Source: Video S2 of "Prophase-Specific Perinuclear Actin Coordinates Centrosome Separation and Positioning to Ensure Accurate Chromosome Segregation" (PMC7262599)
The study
The authors use live imaging of human U2OS cells, with drugs and protein depletion, to ask which forces and cytoskeletal elements control where the two centrosomes (the microtubule organizing centers) lie before nuclear envelope breakdown.

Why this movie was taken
It is part of the basic description of centrosome behaviour in arrested cells. The U2OS cdk1as cells carry an analog-sensitive Cdk1 that 1NM-PP1 inhibits, holding them in late G2. They were treated with 2 µM 1NM-PP1 plus 5 µM STLC, an inhibitor of the kinesin Eg5, for 16 h (20 h in the figure legend). STLC was then washed out before imaging, with 1NM-PP1 kept in the medium. GFP-alpha-tubulin (microtubules) is shown in white. The two side-by-side panels are two representative cells under the same treatment, not a control and a test. Time-lapse movies in the paper are maximum intensity projections. The clock reads h:min, from 00:00 to 02:08. Scale bars 10 µm.

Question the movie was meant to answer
In G2-arrested cells, what do the centrosomes do over time once the Eg5 inhibitor is removed, and where are they positioned?

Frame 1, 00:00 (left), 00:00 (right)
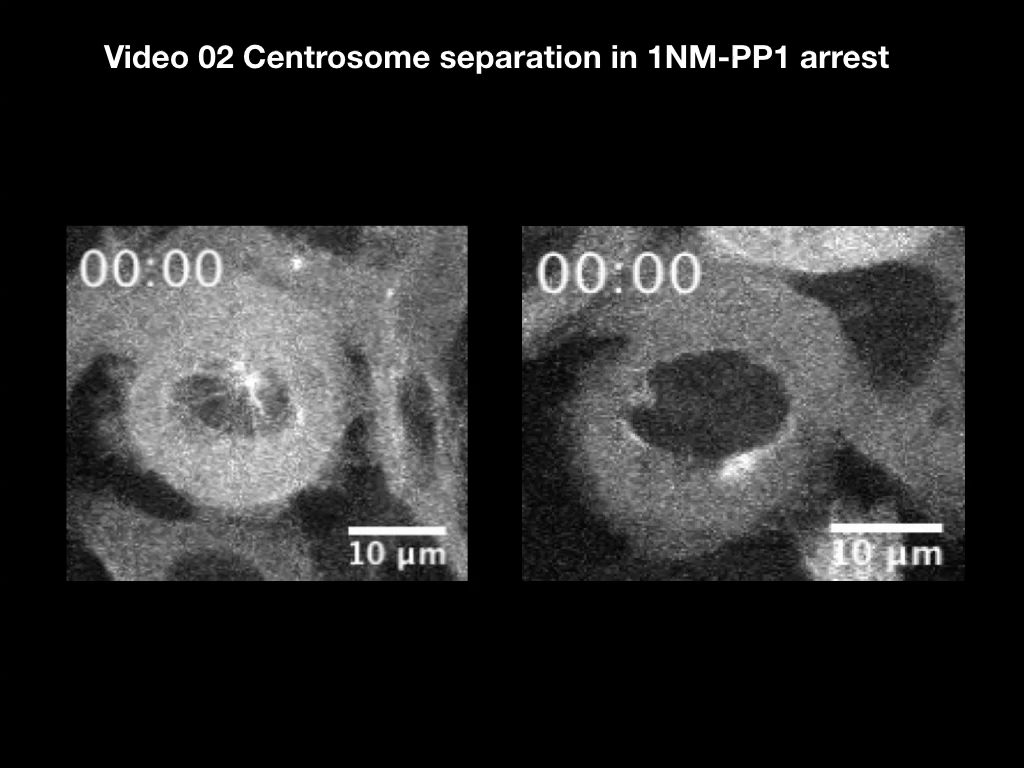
These U2OS cells are held at the door of mitosis: the centrosomes have duplicated, but inhibited Cdk1 keeps the nuclear envelope from breaking down. GFP-alpha-tubulin is still excluded from each nucleus, which confirms that the envelope is intact. Each centrosome nucleates a microtubule aster. Normally, the tetrameric kinesin Eg5 crosslinks antiparallel microtubules from the two asters and slides them apart, while dynein at the nuclear envelope helps keep centrosomes close to the nucleus, and cortical pulling or actomyosin can add force. STLC blocked Eg5 during the arrest, so the pair should have stayed together. Washing it out restores the motor without permitting mitosis, which tests how far centrosomes separate and where they settle.

Both cells start with essentially one microtubule-organizing site. In the left cell, a focus projects over the nucleus and sends out bundles along its surface or in its folds; a second spot about 2 µm away may be the sister centrosome. In the right cell, a single elongated focus hugs the nuclear rim, probably an unresolved pair. So the centrosomes are nucleus-associated and not yet clearly separated. The diffuse cytoplasmic signal is probably soluble tubulin plus microtubules too fine to resolve here.

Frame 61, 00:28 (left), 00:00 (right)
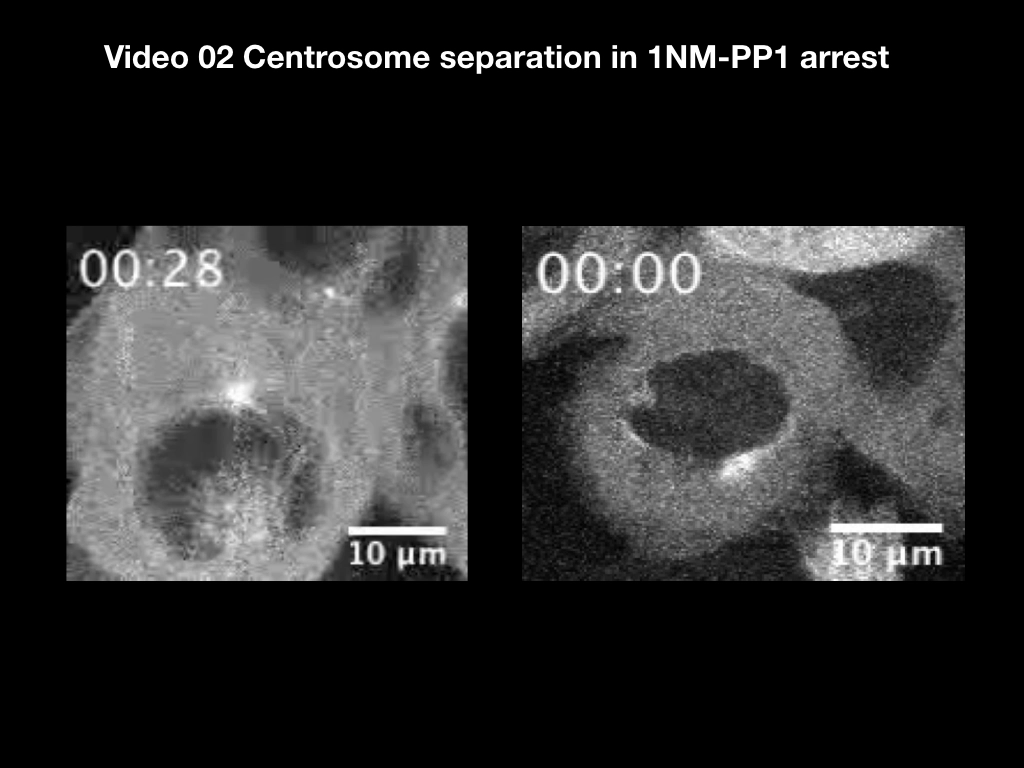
The left cell's centrosomes have not visibly separated after almost half an hour of Eg5 inhibitor washout. By 00:04 the two nearby spots have become one compact focus at the nuclear edge, and it stays single to 00:28. The sisters are probably still paired, or stacked along the viewing axis, so the 2 µm gap noted earlier was not the start of lasting separation. Residual STLC or the time needed to build antiparallel overlaps might explain the lag.

Meanwhile the cell and nuclear profiles widen, the nucleus from about 13 to 19 µm. The cell is probably spreading and flattening, although a focal shift could contribute. The nucleus extends away from the focus, which moves from over it to its rim, yet the two remain in contact: microtubules from the aster line the envelope, consistent with nuclear tethering, perhaps by dynein. Tubulin haze over the nucleus probably marks surface microtubules; much of the interior still excludes tubulin, so the envelope appears intact.

The right panel is still held at 00:00 and adds no evidence.

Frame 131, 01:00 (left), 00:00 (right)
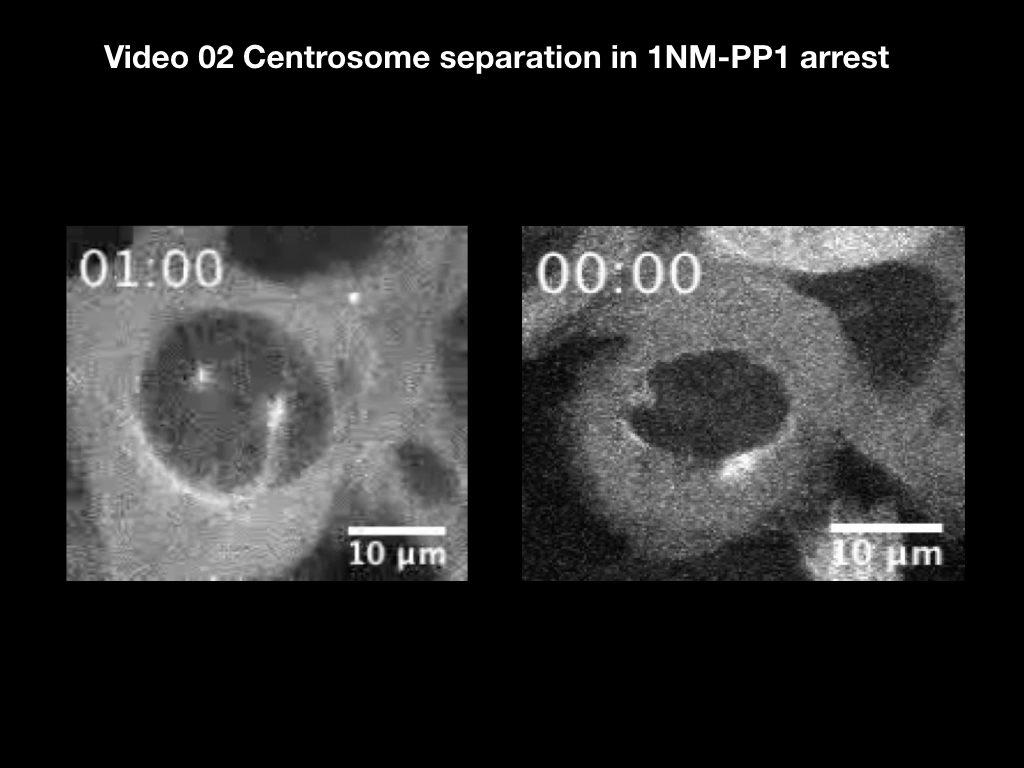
The left cell's sister centrosomes now separate, about 40 minutes after imaging began, while tubulin stays excluded from the nucleus. The single focus sits in a notch of the nuclear rim until 00:38 and resolves into two at 00:40 (about 2.5 µm apart), so it did hold an unresolved pair. The spacing reaches about 5.6 µm by 00:54 and 8.6 µm by 01:00, an average near 0.3 µm/min that roughly doubles after 00:54. A thick band of tubulin signal joins the foci through 00:54 and is thinning at 00:56, as expected if recovering Eg5 slides antiparallel overlaps apart. The fastest step, 00:56–00:58, comes as this link fades, and by 01:00 no bridge is visible, so overlaps may have slid out, or dynein or cortical pulling may contribute. Separation clearly does not need full Cdk1 activity.

Both centrosomes stay nucleus-associated, shifting from the rim to over the nuclear face as the nucleus rounds and moves; they probably lie on its upper or lower surface. From 00:58 one organizes a bundle running to the rim, probably along the envelope. The other looks weaker at 01:00, but the two were about equally bright through 00:58, so this is probably only a momentary difference.

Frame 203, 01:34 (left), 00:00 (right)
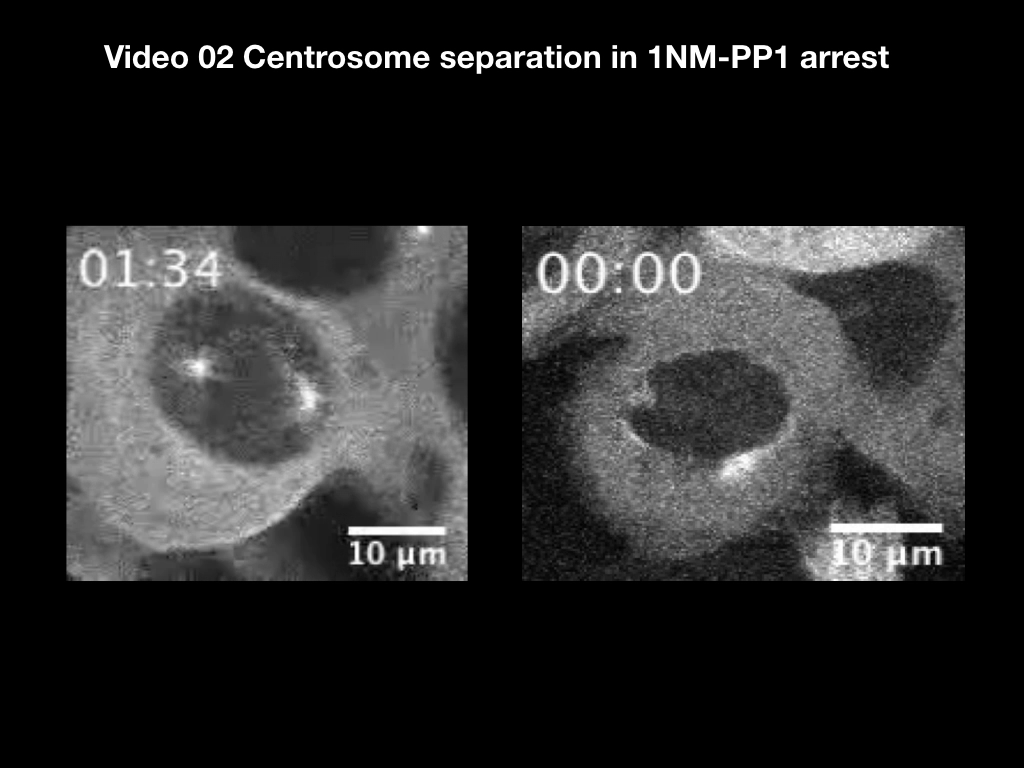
The left cell's centrosomes finish most of their separation and then settle on the nucleus, one on each side. Their spacing grows from about 8.5 µm at 01:00 to 12 µm by 01:16, peaks near 13 µm at 01:26 and slips back to just under 12 µm by 01:34. By 01:20 they lie almost directly opposite each other across the nuclear centre. That plateau suggests a balance: outward force, probably from Eg5 and perhaps dynein, is now resisted by tethering to the envelope, by restraint from actin, or by loss of antiparallel overlap. Only short inward rays appear around 01:16–01:20, and no continuous microtubule bridge joins the asters, though sparse overlaps could go undetected.

Both centrosomes stay within or at the nuclear outline as the nucleus shifts and becomes more oval. One reaches the rim at about 01:26 and stays near it; the other ends further in over the nuclear face, so separation has not carried them to the cell edge. The long bundle to the rim fades by about 01:10. The centrosome that is dimmer from 01:08 to 01:20 then outshines its sister from 01:26, with short rays toward its own rim, through more nucleation or a focus change. Tubulin exclusion persists, consistent with continued G2 arrest.

The right panel remains held.

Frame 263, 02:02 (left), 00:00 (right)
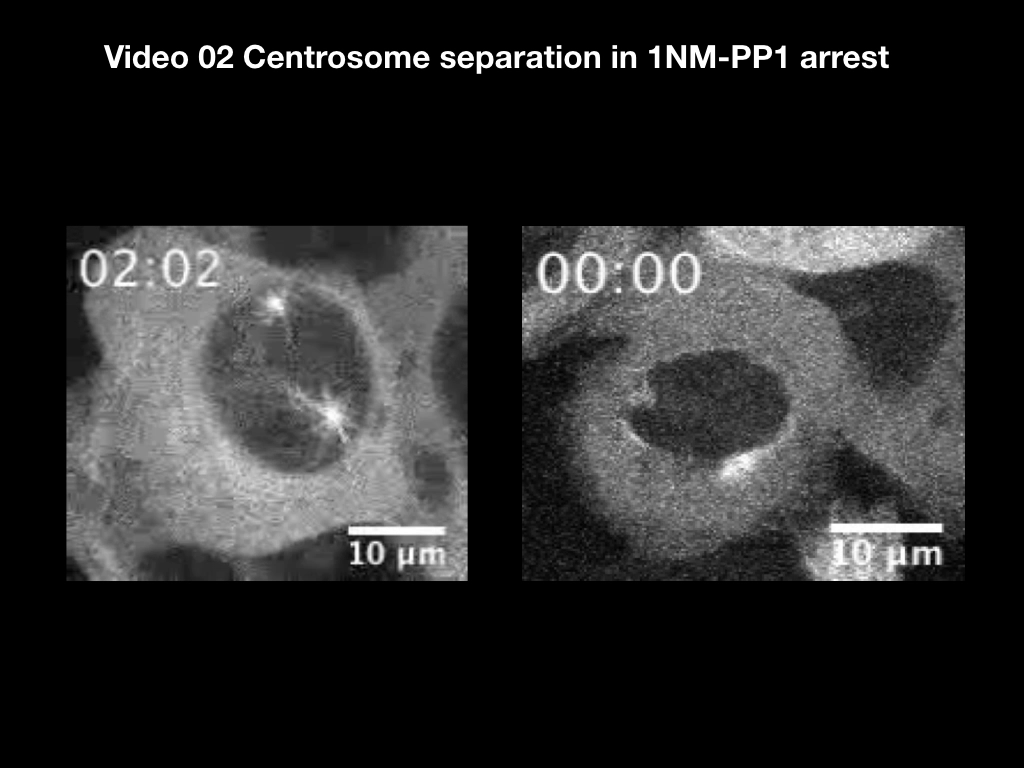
The left cell's centrosomes keep moving as a separated pair over the intact nucleus, so the earlier plateau was a dynamic balance rather than a fixed end point. Their projected spacing dips from just under 12 to 10.5 µm by 01:38, stays near that until 01:52, then widens to about 13 µm by 01:58 and holds there to 02:02. Their axis meanwhile turns by about 45°. The nucleus turns and changes shape too, but apparently by less, roughly 30°, so the centrosomes probably also slide over its surface. They end near opposite ends, closer to the nuclear long axis.

One aster sends a first curved fibre inward at 01:42 and long bundles by 01:46. From about 01:56, during the widening, thin fibres from both asters appear to meet over the nuclear face, and they still do at 02:02. If they overlap antiparallel, Eg5 could push along them, which would fit the renewed widening; projection cannot prove contact. Dynein on the envelope could explain the sliding and continued nuclear attachment. Tubulin exclusion shows that G2 arrest holds.

The right panel remains held.

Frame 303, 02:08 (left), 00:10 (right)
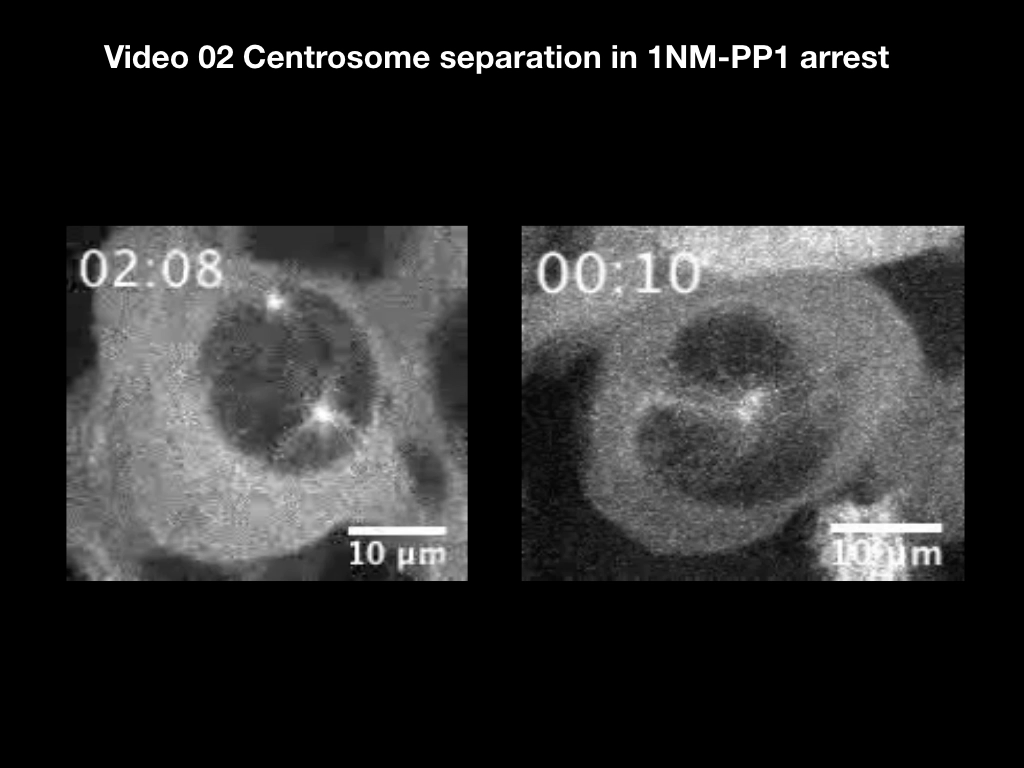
The left cell ends its record with both centrosomes still separated on an intact nucleus, about 12.5 µm apart and close to the earlier plateau. At 02:04–02:06 the larger aster still sends a stout fibre roughly toward its sister, while spacing holds slightly above 13 µm; at 02:08 that fibre is gone and its microtubules fan toward the near rim instead. The contact between asters, if real, is short-lived. The sister sits at the nuclear rim.

The right cell now begins its own sequence, and its two centrosomes can already be told apart from 00:02, about 1.5–2 µm from each other. They gain no distance through 00:10, as expected if Eg5 is only starting to recover. At 00:02 its nuclear profile already appears split by a tubulin-lined cleft, with the pair at the cleft's inner end, and the profile then widens. So abrupt a change in two minutes probably includes a focus shift to another level of a folded or lobed nucleus, with the cell flattening as well. It is unlikely to be dividing: tubulin remains reduced over both lobes and no spindle forms. Microtubules along the fold may help anchor the pair there, perhaps with envelope dynein, which Cdk1 inhibition only partly displaces in HeLa cells in G2 (PMC10140047).

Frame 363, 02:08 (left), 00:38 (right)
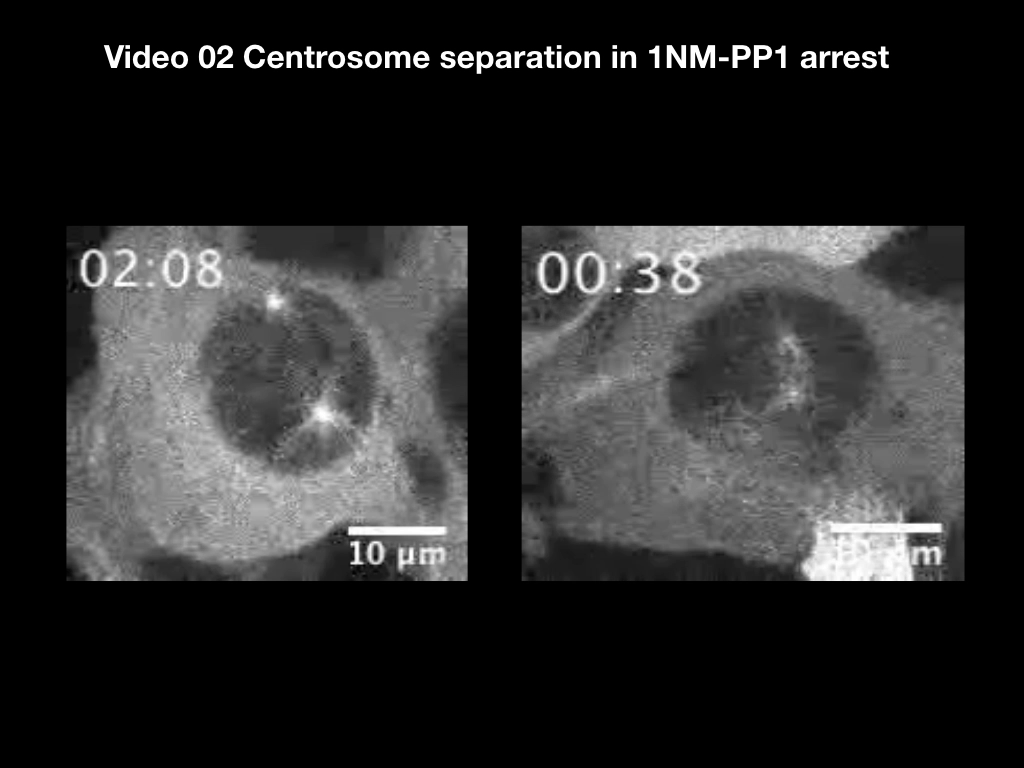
The right cell's centrosomes now separate, repeating what the left cell did but starting about a quarter of an hour sooner. The two close foci stay about 1.5–2 µm apart through 00:24, with no net gain. Their projected spacing then grows to about 3 µm at 00:28, 4 µm at 00:34 and just under 5 µm at 00:38. That is about 0.2 µm/min, slower than the left cell's average of about 0.3. Tubulin signal still links the foci at 00:38, which fits recovering Eg5 sliding antiparallel microtubules apart, though projection cannot show polarity or rule out a dynein contribution.

Meanwhile the tubulin-lined cleft disappears, and by 00:24–00:28 the two lobes read as one broad nucleus, supporting the earlier view of a folded nucleus rather than division. The cell is probably flattening as it spreads. Both centrosomes stay over the nuclear face, consistent with envelope tethering, and nuclear tubulin exclusion indicates that G2 arrest holds.

The left panel is held at 02:08.

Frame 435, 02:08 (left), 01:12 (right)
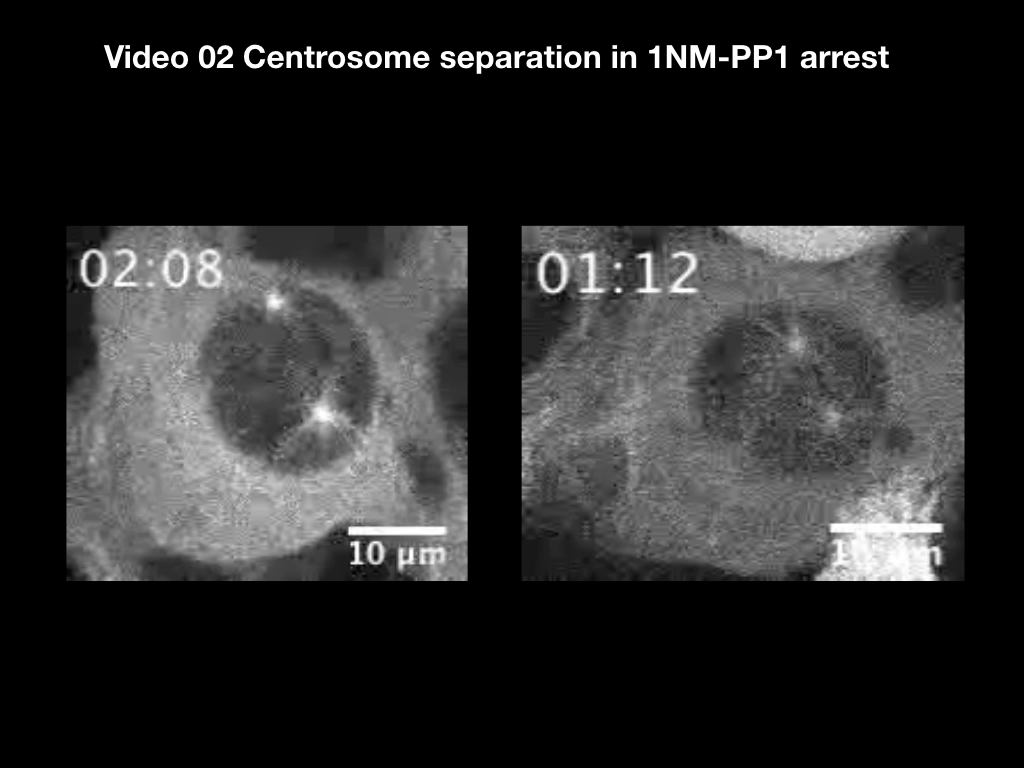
The right cell's centrosomes go on separating at about the same pace and then stall on the nucleus. Projected spacing rises from just under 5 µm to about 8.4 µm by 01:00, roughly 0.16 µm/min, then slips to about 7.5 µm by 01:12. That is well short of the left cell's 12 µm, so the two cells share a plateau-like behaviour but not a fixed distance, although height differences are lost in projection.

The tubulin link between the foci thins as each becomes a distinct aster by 00:50, with only faint fibres between them afterward. Fewer antiparallel overlaps would give Eg5 less to push on, which could explain the stall that follows; envelope tethering, perhaps through dynein, or actin around the nucleus may also resist. The pair's axis swings about 35° by 00:50, then partly back, so the centrosomes remain mobile.

Both stay over the nuclear face rather than moving toward the cell edge. Tubulin haze over the rounder nucleus increases, probably surface microtubules or falling contrast, but the nuclear boundary persists, consistent with G2 arrest.

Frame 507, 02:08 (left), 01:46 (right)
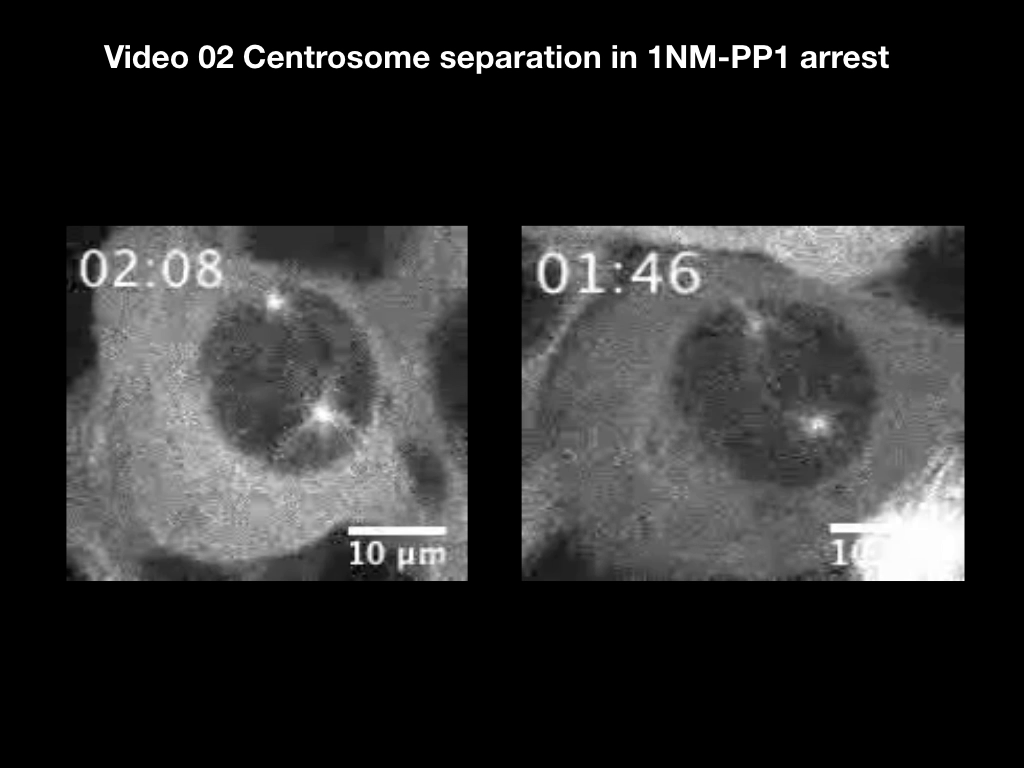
The right cell's centrosomes start separating again, so the earlier stall was a pause rather than a final balance. Their projected spacing hovers around 7.5–8 µm until 01:22, then reaches about 9 µm by 01:28 and 10.5 µm by 01:46, nearer the left cell's 12–13 µm. This late phase is slow, roughly 0.1 µm/min, with a small dip near 01:40.

A tubulin-lined groove crosses the nucleus through both centrosomes at 01:22, and fine fibres span the gap at 01:28, as separation resumes. If these overlap antiparallel, Eg5 could push along them; the groove is probably a nuclear fold that guides microtubules, though dynein pulling along the envelope could also contribute. The fibres then fade, leaving a faint inward track from the weaker centrosome by 01:46.

That centrosome stays at or just inside the nuclear rim, while its brighter sister remains over the face, so neither leaves the nucleus. Nuclear tubulin exclusion is clear again, supporting continued G2 arrest and suggesting that the earlier haze was mostly contrast or focus.

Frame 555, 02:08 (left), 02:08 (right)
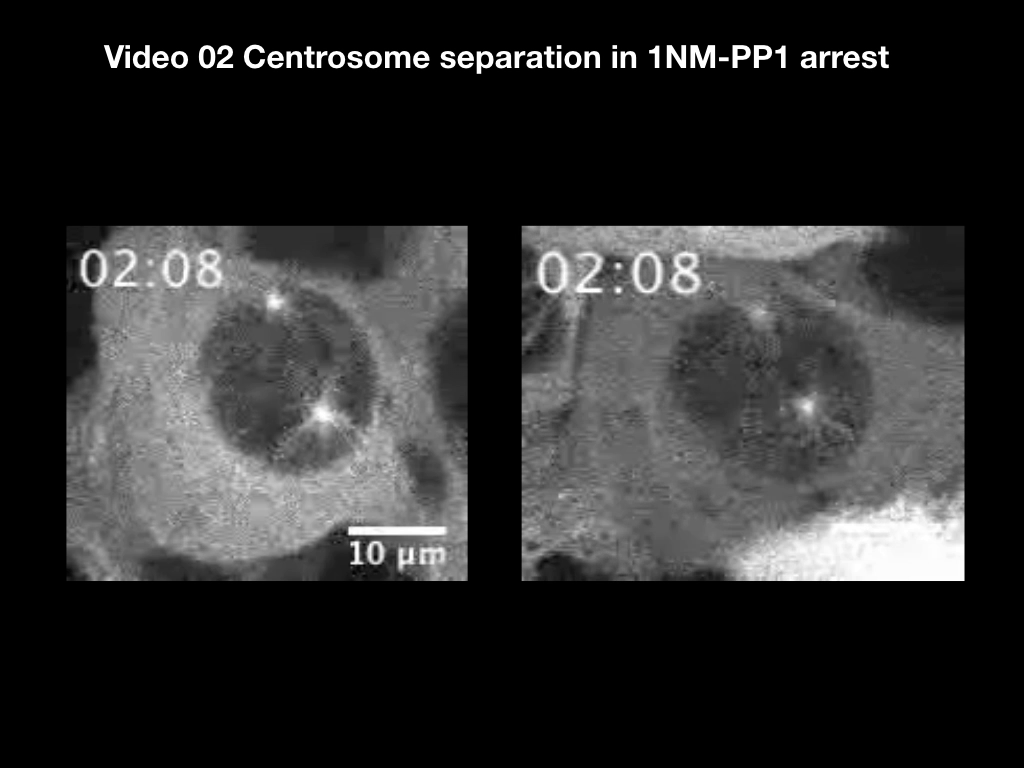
The right cell's centrosomes stop gaining distance and end as a separated pair on the intact nucleus, as in the left cell. Their projected spacing stays at about 10–11 µm from 01:46 through 02:06, a plateau of some 20 minutes, and reads about 9.6 µm only at 02:08. The weaker centrosome keeps to the nuclear rim, while its brighter sister lies well inside over the nuclear face and is a little further in at 02:08. That last dip could be sliding along the envelope or a height change, and one time point cannot show a return. The plateau itself means outward push and restraint are roughly balanced, as the left cell's pair suggested, though which motor or filament supplies the restraint is not visible here.

The brighter aster sends short microtubules toward the nearer rim, with no clear bridge to its sister, so the motor acting at this stage cannot be identified. Tubulin exclusion still marks the G2 arrest.

Together, the cells show that after Eg5 inhibitor washout, centrosomes can separate by about 10–13 µm with Cdk1 inhibited, yet remain nucleus-associated and mobile. Without a comparison cell kept in STLC in this movie, attributing separation to Eg5 remains an inference.

